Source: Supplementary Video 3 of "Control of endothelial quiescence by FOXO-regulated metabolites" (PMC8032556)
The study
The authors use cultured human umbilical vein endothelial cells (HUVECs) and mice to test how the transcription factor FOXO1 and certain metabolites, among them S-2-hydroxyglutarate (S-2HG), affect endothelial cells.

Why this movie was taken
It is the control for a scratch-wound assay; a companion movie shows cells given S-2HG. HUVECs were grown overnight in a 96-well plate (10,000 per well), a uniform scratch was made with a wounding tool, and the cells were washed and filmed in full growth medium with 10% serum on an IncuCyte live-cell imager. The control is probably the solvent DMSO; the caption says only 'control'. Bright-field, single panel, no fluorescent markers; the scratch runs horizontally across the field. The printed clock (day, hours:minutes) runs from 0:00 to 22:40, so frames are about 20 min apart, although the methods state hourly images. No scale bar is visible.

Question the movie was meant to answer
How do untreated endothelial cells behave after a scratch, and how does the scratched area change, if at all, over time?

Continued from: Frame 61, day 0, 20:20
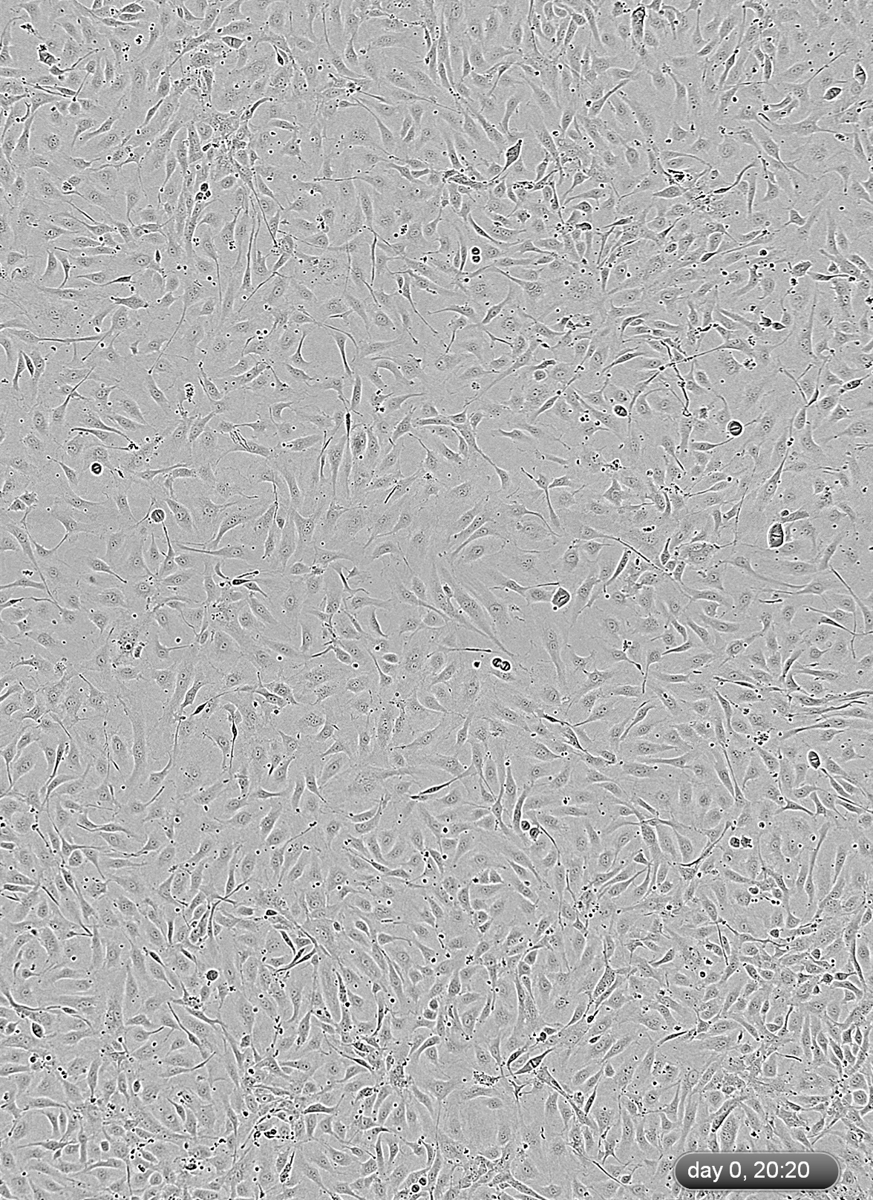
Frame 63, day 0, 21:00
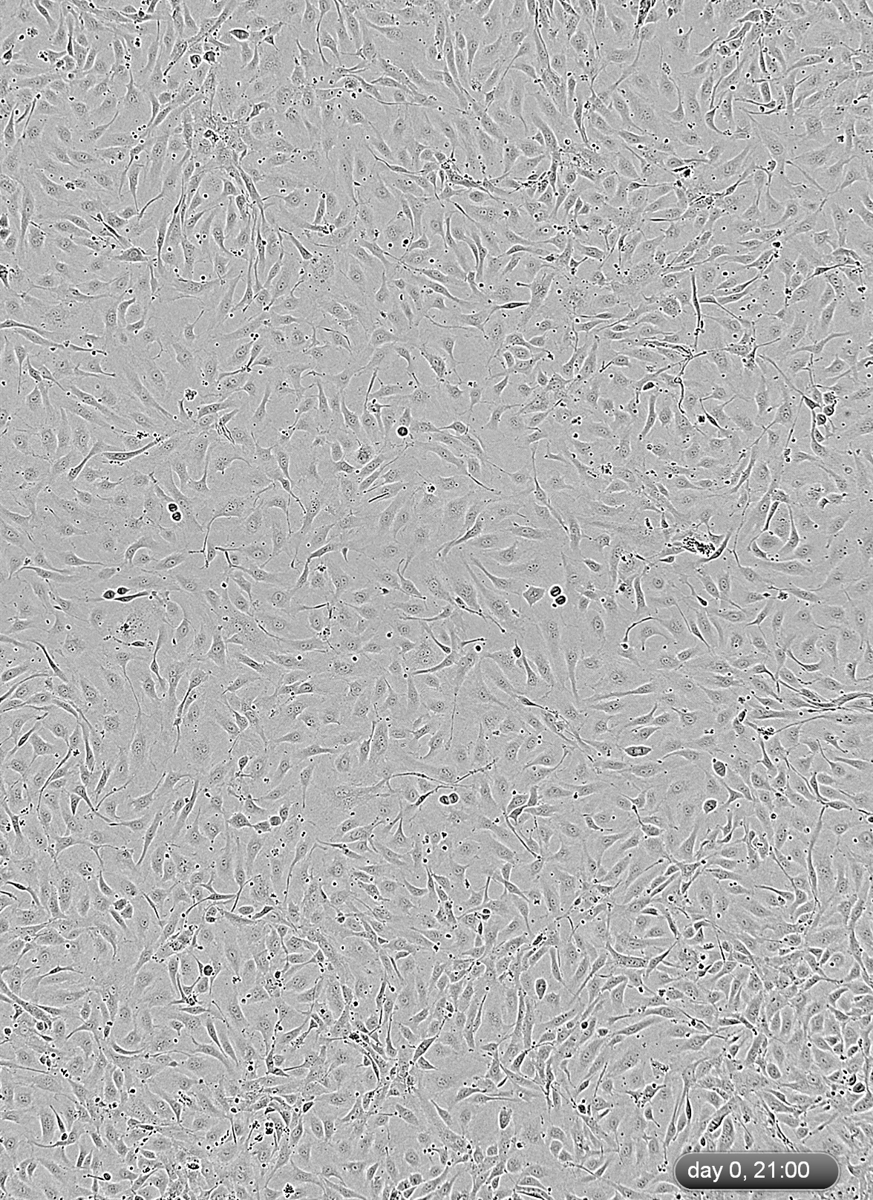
The endothelial cells are still dividing and respreading across the former gap, with little further gain in coverage: bare patches remain between slender cells. The cell held with a metaphase-like bar since 19:40 had split by 20:40, so its delay ended in division. The elongated mitotic cell with dark bars at 20:20 became a pair by 20:40, which supports the anaphase reading. By 21:00, two thin, curved cells at its site are probably its daughters, already readhered and re-elongated. On the other side of the field, an elongated, condensed cell at 20:40 is now a pair, and a cell below the gap shows a plate-like bar.

Loss may also occur within the filled-in region. A compact cluster of small round bodies appeared by 20:40 where a broad, flat, granular cell had been drawing in up to 20:20, and it looked more spread out and granular at 21:00. That place and speed fit a cell collapsing in apoptotic blebbing and fragmentation, though settling debris is possible. Division still outnumbers such events here, so net cell number probably continues to rise.

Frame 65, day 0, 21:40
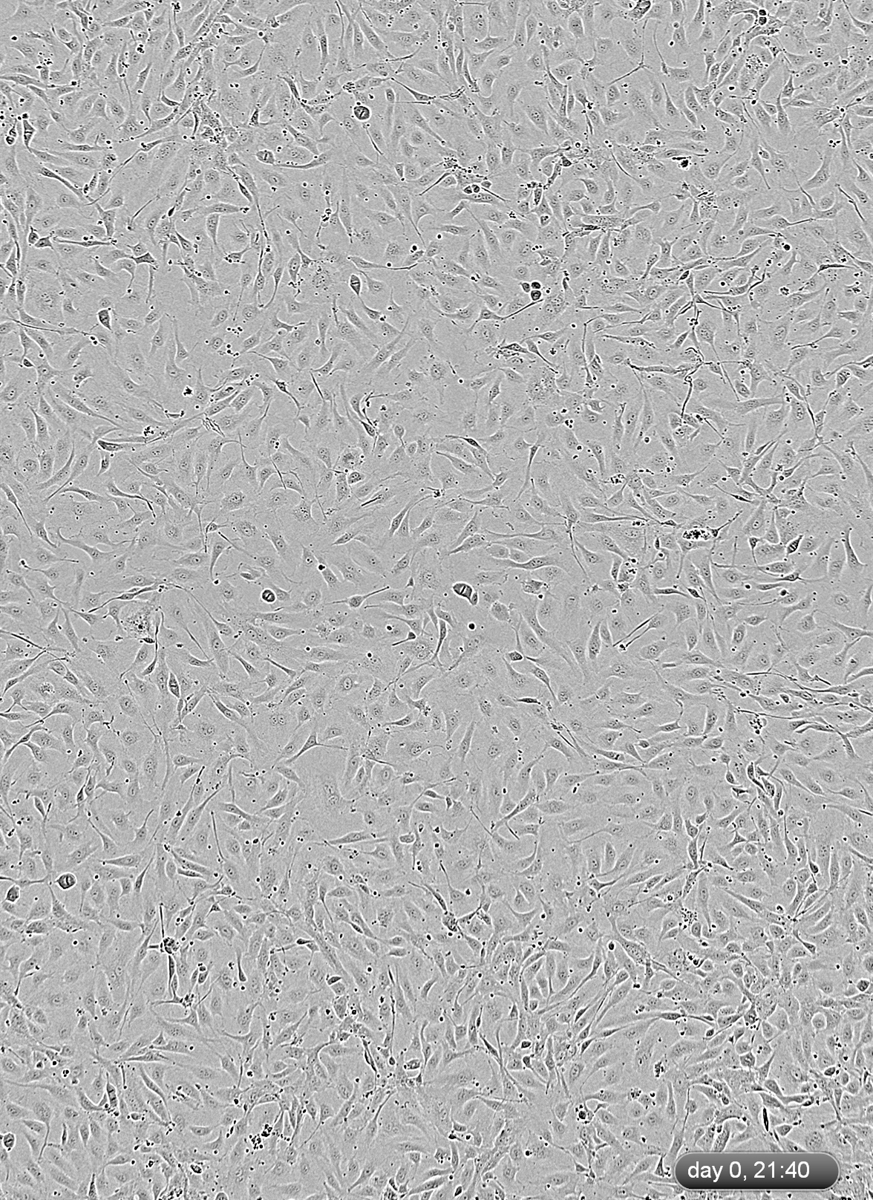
The endothelial cells are still cycling across the healed field, and migration adds little net coverage: the former gap is now a thin layer of mixed spindle and polygonal cells with small bare patches, no longer two opposing fronts. In the upper sheet, a cell probably still spread at 21:00 was round with a plate-like bar at 21:20 and a pair by 21:40. The pairs seen at 21:00 have mostly lost their rounded look, consistent with prompt respreading.

Mitosis also continues within the former gap, where two cells now show plate-like bars. One appears to keep a tapered tail, perhaps a last attachment not yet released, though a touching neighbour could look the same. Another cell, in the upper sheet, was only partly drawn in at 21:20 and is round with a plate-like bar at 21:40, so it is slower on the way into metaphase than its neighbour but not arrested. On the upper side of the former gap, a dark granular cluster persists without flattening, favouring death or debris over division.

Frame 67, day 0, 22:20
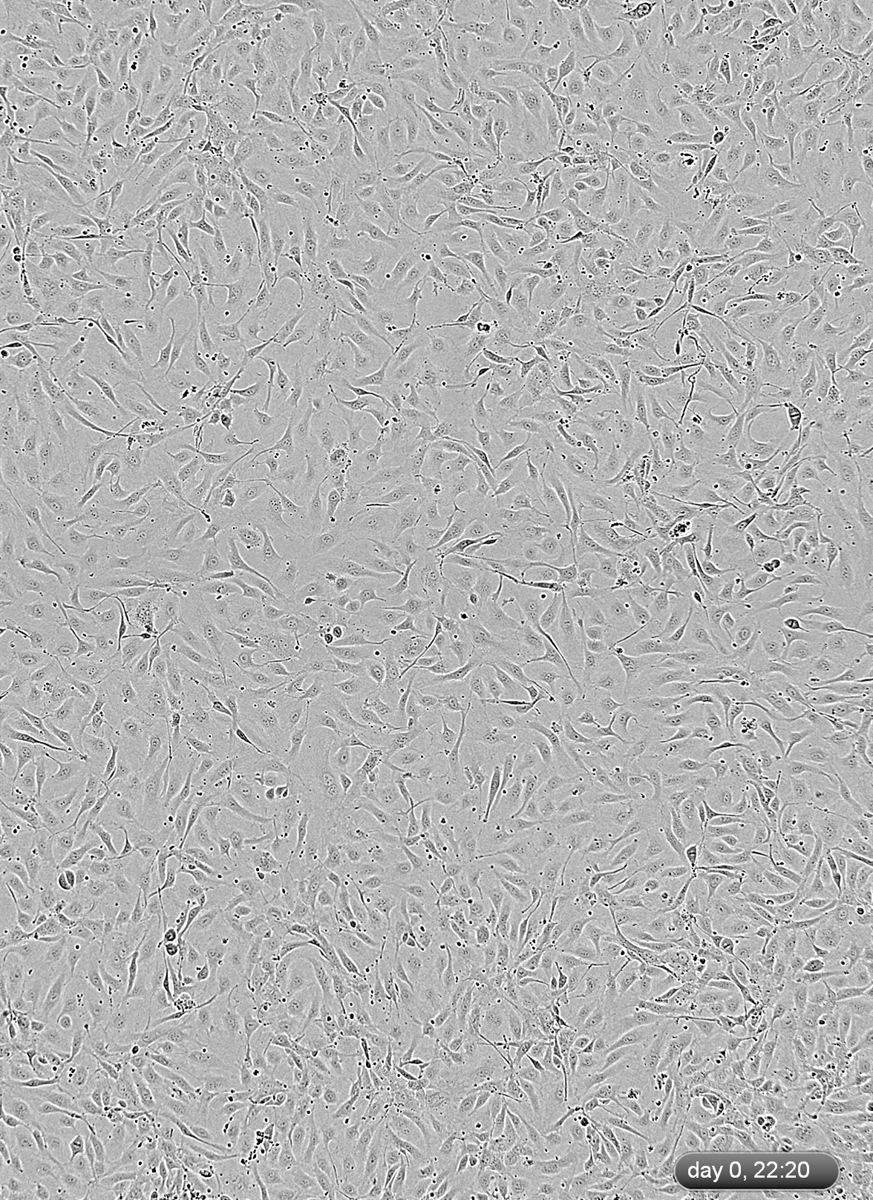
The endothelial cells are still proliferating across the healed field, while net coverage hardly changes: slender cells shift among themselves and small bare patches remain. The two cells with metaphase-like bars in the former gap no longer stood out at their sites by 22:00. Both probably divided and began to spread, including the tailed one, although I cannot identify their daughters.

New mitoses replace them. On the lower side of the former gap, a condensed cell at 22:00 is a pair by 22:20, and two oval cells on the opposite side now show bar-like chromatin. One borders a bare patch, so open space and division still coexist.

Other mitoses resolve. The upper-sheet cell with a plate-like bar at 21:40 was still round at 22:00, and pale, flattening cells now lie at its site; it probably divided, about an hour after it began to round. A lower-sheet cell with a bar at 21:40 and 22:00 now appears to be splitting, so metaphase there lasted at least 20 minutes. The dark granular cluster has become more compact without flattening, still favouring death or debris.

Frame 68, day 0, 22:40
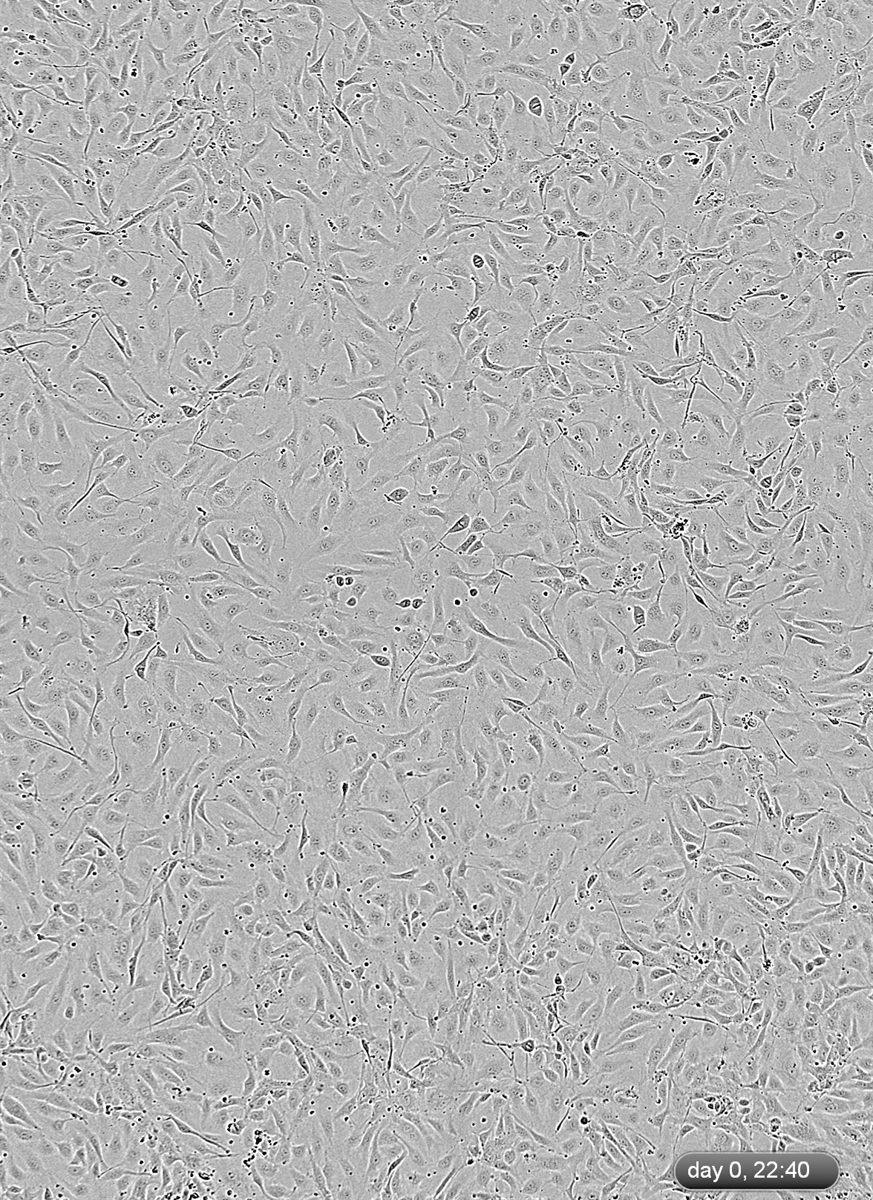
The endothelial cells end the movie still dividing across a closed but loosely packed wound; over these 20 minutes coverage hardly changes. On the lower side of the former gap, a condensed, teardrop-shaped cell at 22:20 has become two closely apposed cells. Within the former gap, two fresh round pairs lie near each other, and several condensed cells show bar-like chromatin, so cells there have not yet become quiescent. The previous pairs no longer stand out at their sites, and an oval cell that showed a bar at 22:20 is gone, with two slender cells near its place that are probably its readhered daughters.

Death may accompany this turnover: within the filled-in region a granular, blebbed cluster has appeared where only spread or partly retracted cells lay at 22:20, though a single frame cannot separate apoptosis from settled debris. The older dark cluster still has not flattened.

Overall, untreated cells closed the wound first by crawling, with division adding cells throughout and slower infilling afterwards. How far closure depended on division is unresolved without blocking it. This is the baseline for S-2HG.

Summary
The endothelial cells closed the wound mainly by crawling, while division added cells throughout. Scratching had removed neighbours along two edges by 0:00, leaving bare substrate about a third of the field high. Within the first hour or so edge cells spread into it, probably by lamellipodia. The strip was about half its original width by 6:00, with uneven leaders and loosely connected followers, and about 30% of it by 10:40, when the fronts were less than a cell length apart in places and a leader divided within the gap. Cells from the two fronts interleaved across part of the wound by 13:40. Closure then slowed: by 16:00–17:00 only separate pockets remained, and by 20:20 slender cells covered the former strip. At 22:40 it was a loose layer with small bare patches and cells still dividing. Serum probably supported both migration and division. Some cells probably died, but division appeared more frequent. Junctions and signalling were not visible.

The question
The movie answers the question clearly for this well. Untreated endothelial cells migrate into the scratch from both sides and keep dividing, and the scratched area shrinks until no continuous gap remains. The 0:00, 10:40 and 17:00 frames show a wide strip, a narrow uneven strip and then small pockets; 20:20 and 22:40 show near-complete, loosely packed coverage. In the companion S-2HG well a gap of similar starting width was still over a third as wide at 22:40, so this closure is not inevitable under these conditions. The movie only partly answers why. Early narrowing is too fast for division alone, but the share due to division is unmeasured. One well gives no variability, and this control alone cannot show how S-2HG acts.

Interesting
First, cells divided at the front and within the gap (10:00–10:40), and continued after the sheets merged. Division may help infill, and the loose contacts may be too weak to impose quiescence. I am confident of the divisions, less so of their role. Blocking proliferation, with EdU or FUCCI readouts, would test this.

Second, leaders did not keep straight on. Some turned along the edge; one lay alone at 7:20 with its broad margin facing the gap, and its body drew back only after a follower's process reached it at 7:40–8:00. Contact with followers may therefore restrain a leader as well as guide it. Confidence is good for the sequence, since the cell carried a visible particle, but low for the cause. Labelled-cell tracking with VE-cadherin imaging, then junction disruption, would test it.

Third, time in mitosis varied: many cells were round in one frame and a pair in the next, 20 minutes later, but one above the former gap kept a metaphase-like bar from 19:40 to 20:20 and had split by 20:40. This could reflect delayed chromosome attachment. Confidence in the variation is moderate, in the cause low. H2B-labelled imaging every few minutes, with a spindle-checkpoint inhibitor, would test it.

